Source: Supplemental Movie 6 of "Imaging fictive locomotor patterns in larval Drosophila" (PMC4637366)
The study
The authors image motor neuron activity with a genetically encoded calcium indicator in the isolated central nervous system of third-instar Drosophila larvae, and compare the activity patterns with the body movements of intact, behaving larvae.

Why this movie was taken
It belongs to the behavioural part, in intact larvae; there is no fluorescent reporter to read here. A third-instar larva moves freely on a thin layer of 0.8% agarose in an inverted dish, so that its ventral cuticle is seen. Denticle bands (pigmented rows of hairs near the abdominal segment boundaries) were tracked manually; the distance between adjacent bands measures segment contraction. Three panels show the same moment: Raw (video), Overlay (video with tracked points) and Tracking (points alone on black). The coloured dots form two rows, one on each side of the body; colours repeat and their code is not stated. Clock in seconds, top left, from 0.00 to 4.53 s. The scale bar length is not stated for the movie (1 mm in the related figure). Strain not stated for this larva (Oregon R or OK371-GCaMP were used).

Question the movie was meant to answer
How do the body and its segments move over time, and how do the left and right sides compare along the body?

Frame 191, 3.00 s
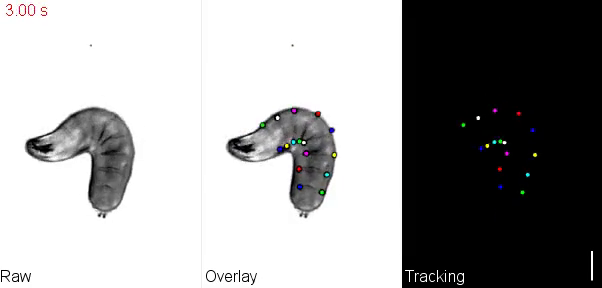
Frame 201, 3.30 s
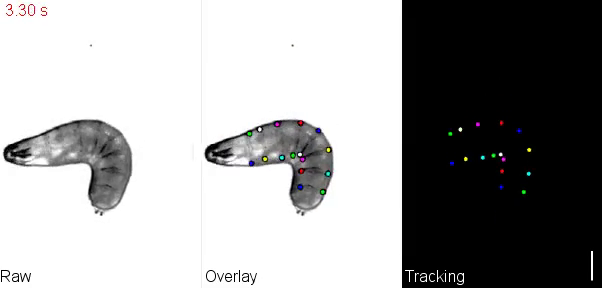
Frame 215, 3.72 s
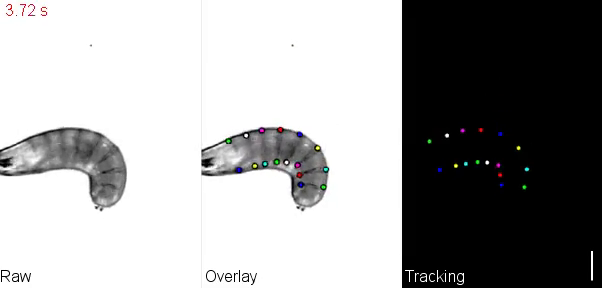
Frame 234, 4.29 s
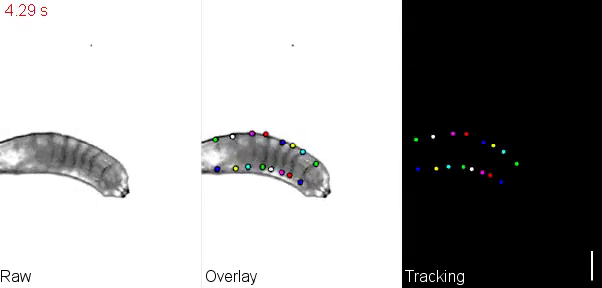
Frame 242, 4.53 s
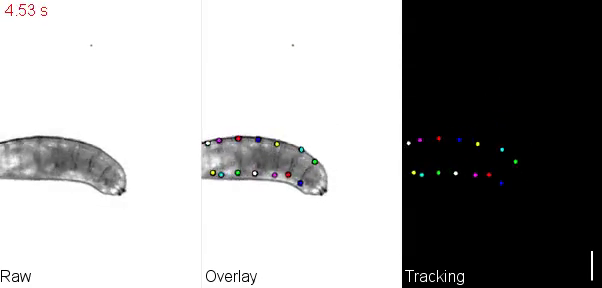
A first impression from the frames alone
A short, two-sided forward wave starts inside the bend without a tail contraction. Frames: the outer fourth, third, second and first intervals shorten in turn between about 3.66 and 3.90 s. Their inner partners in the second and third intervals also shorten, and the rear bands hardly move. Established: earlier work cited in the notes reports waves resuming within the bend after very large head sweeps. Inference: the stretched or compressed bend may supply the start signal through sensory feedback. The unusual part is that it follows an anterior-only contraction at about 3.27 s and precedes a normal tail start at 4.02 s, so the start site seems to shift between successive cycles.

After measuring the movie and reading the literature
Crawling may restart from inside the bend
After one sharp turn, one fly larva moved its front half forward from inside the bend while its tail stayed put, which fits a restart already described after large turns, although simple unbending may explain part of it.

Two results limit the finding. In the raw video the front of the body starts moving almost at once from band 5 to band 1, where a travelling wave should start in turn; the same measure clearly resolves the preceding normal wave. And the last measured segment, A7, is not silent: by the authors' tracked points it shortens 11% on the outer and 31% on the inner side, more than the 6% dip of outer A5 from which the sequence seems to start.

What remains is one event, in one turn of one wild-type larva. A larva crawls by a wave of shortening from tail to head. Here, after a turn that bends the body by 123 degrees, the front part moves forward by 11-24 pixels at bands 2-5 while bands 7-8 and the tail end hardly move. The distances between tracked denticle bands reach their minima in forward order: A5, A4, A3, A2 and A1 on the outer side, and A3, A2 and A1 on the inner side. This order survives one pixel of added tracking noise in 95-96% of trials. Inner A4 and A5 lengthen as the bend opens, so the event is two-sided only in A3-A1.

In straight crawling (Movie S5), 7 of 7 fully seen waves start at the tail by the tracked points, and 5 of 5 by raw motion. No second turning movie exists, and the one turn that the paper plots restarts at A7.

The best account is a restart of crawling from within the bend, mixed with unbending of the body, at about 0.65. Mainly passive unbending stands at about 0.25: it explains the simultaneous onset and the compression of inner A6-A7, but less well the ordered minima. A weak tail start is less likely, since A7 does not lead. Muscle activity was not recorded, so neither active contraction nor a sensory trigger is shown.

Nothing like this is reported in the source passages read, although Fig. 6I holds that segments ahead of the tail can start forward waves in the isolated nervous system. Lahiri et al. 2011 already described restarts within the bend after turns above 90 degrees and suggested proprioceptive feedback. The only remainder is that the next tail wave returns while this larva is still bent by about 94 degrees. Four successive forward pulses reach back to band 3-4, band 3-4, band 5 and the tail, a shift in 2 of 3 steps; the first two may be no more than head extension. This is an ordinary, mostly explained event, useful mainly as a third-instar example.

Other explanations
1. Mainly passive straightening, or a pull by the head, with the bend rolling backwards (about 0.25). For: simultaneous motion onset in bands 1-5, inner A4-A5 lengthening while inner A6-A7 compress. Against: ordered minima on the outer side and in inner A3-A1, with at least partial re-lengthening afterwards.

2. Weak wave beginning at the tail (about 0.08). For: A7 shortens 11% outer and 31% inner. Against: A7 does not precede outer A5 (both half-drops 3.57 s outer; inner A7 3.63 s), bands 7-8 hardly move in raw flow, and inner A7 has been shortening slowly since about 3.2 s, as bend compression would give.

3. Manual-tracking error or splice as the whole cause (about 0.02). Against: raw flow shows the same front-limited displacement and no frames repeat.

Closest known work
Nearest: PMC3156121, Lahiri et al. 2011 (opened). Same: after head sweeps above 90 degrees the first and subsequent waves tend to start within the bent region (A3 marked in its Fig. 7); the bend moves backwards; probability rises with angle; proprioceptive feedback is suggested. Different: second instar, muscle GFP, thermal stimulus; large turns need 4-6 cycles, each starting in the bend. Left as new: only that here the tail wave returns with the body still bent about 94 degrees (n = 1).

PMC6636753, Loveless et al. 2019 (passages opened): model in which stored bending energy can restart peristalsis; supports a mechanical route; no measured mid-body start in those passages.

PMC4446794, Berni 2015 (passages opened): turns start in the thorax and spread backwards; no mid-body restart in those passages.

PMC4637366, source: latent initiation sites in the isolated CNS, not this event.

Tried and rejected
Withdrawn: "the tail stays silent" (A7 shortens on both sides) and "raw video shows a travelling wave" (raw onset is near-simultaneous in bands 1-5). Withdrawn: a steady backward march of start sites; the first two pulses share the same limit. Rejected: splice or repeated frames; tracking error as the whole cause; Fig. 8B as a plot of this turn. Failed: template matching at the body edge to decide the outer A7 dip.

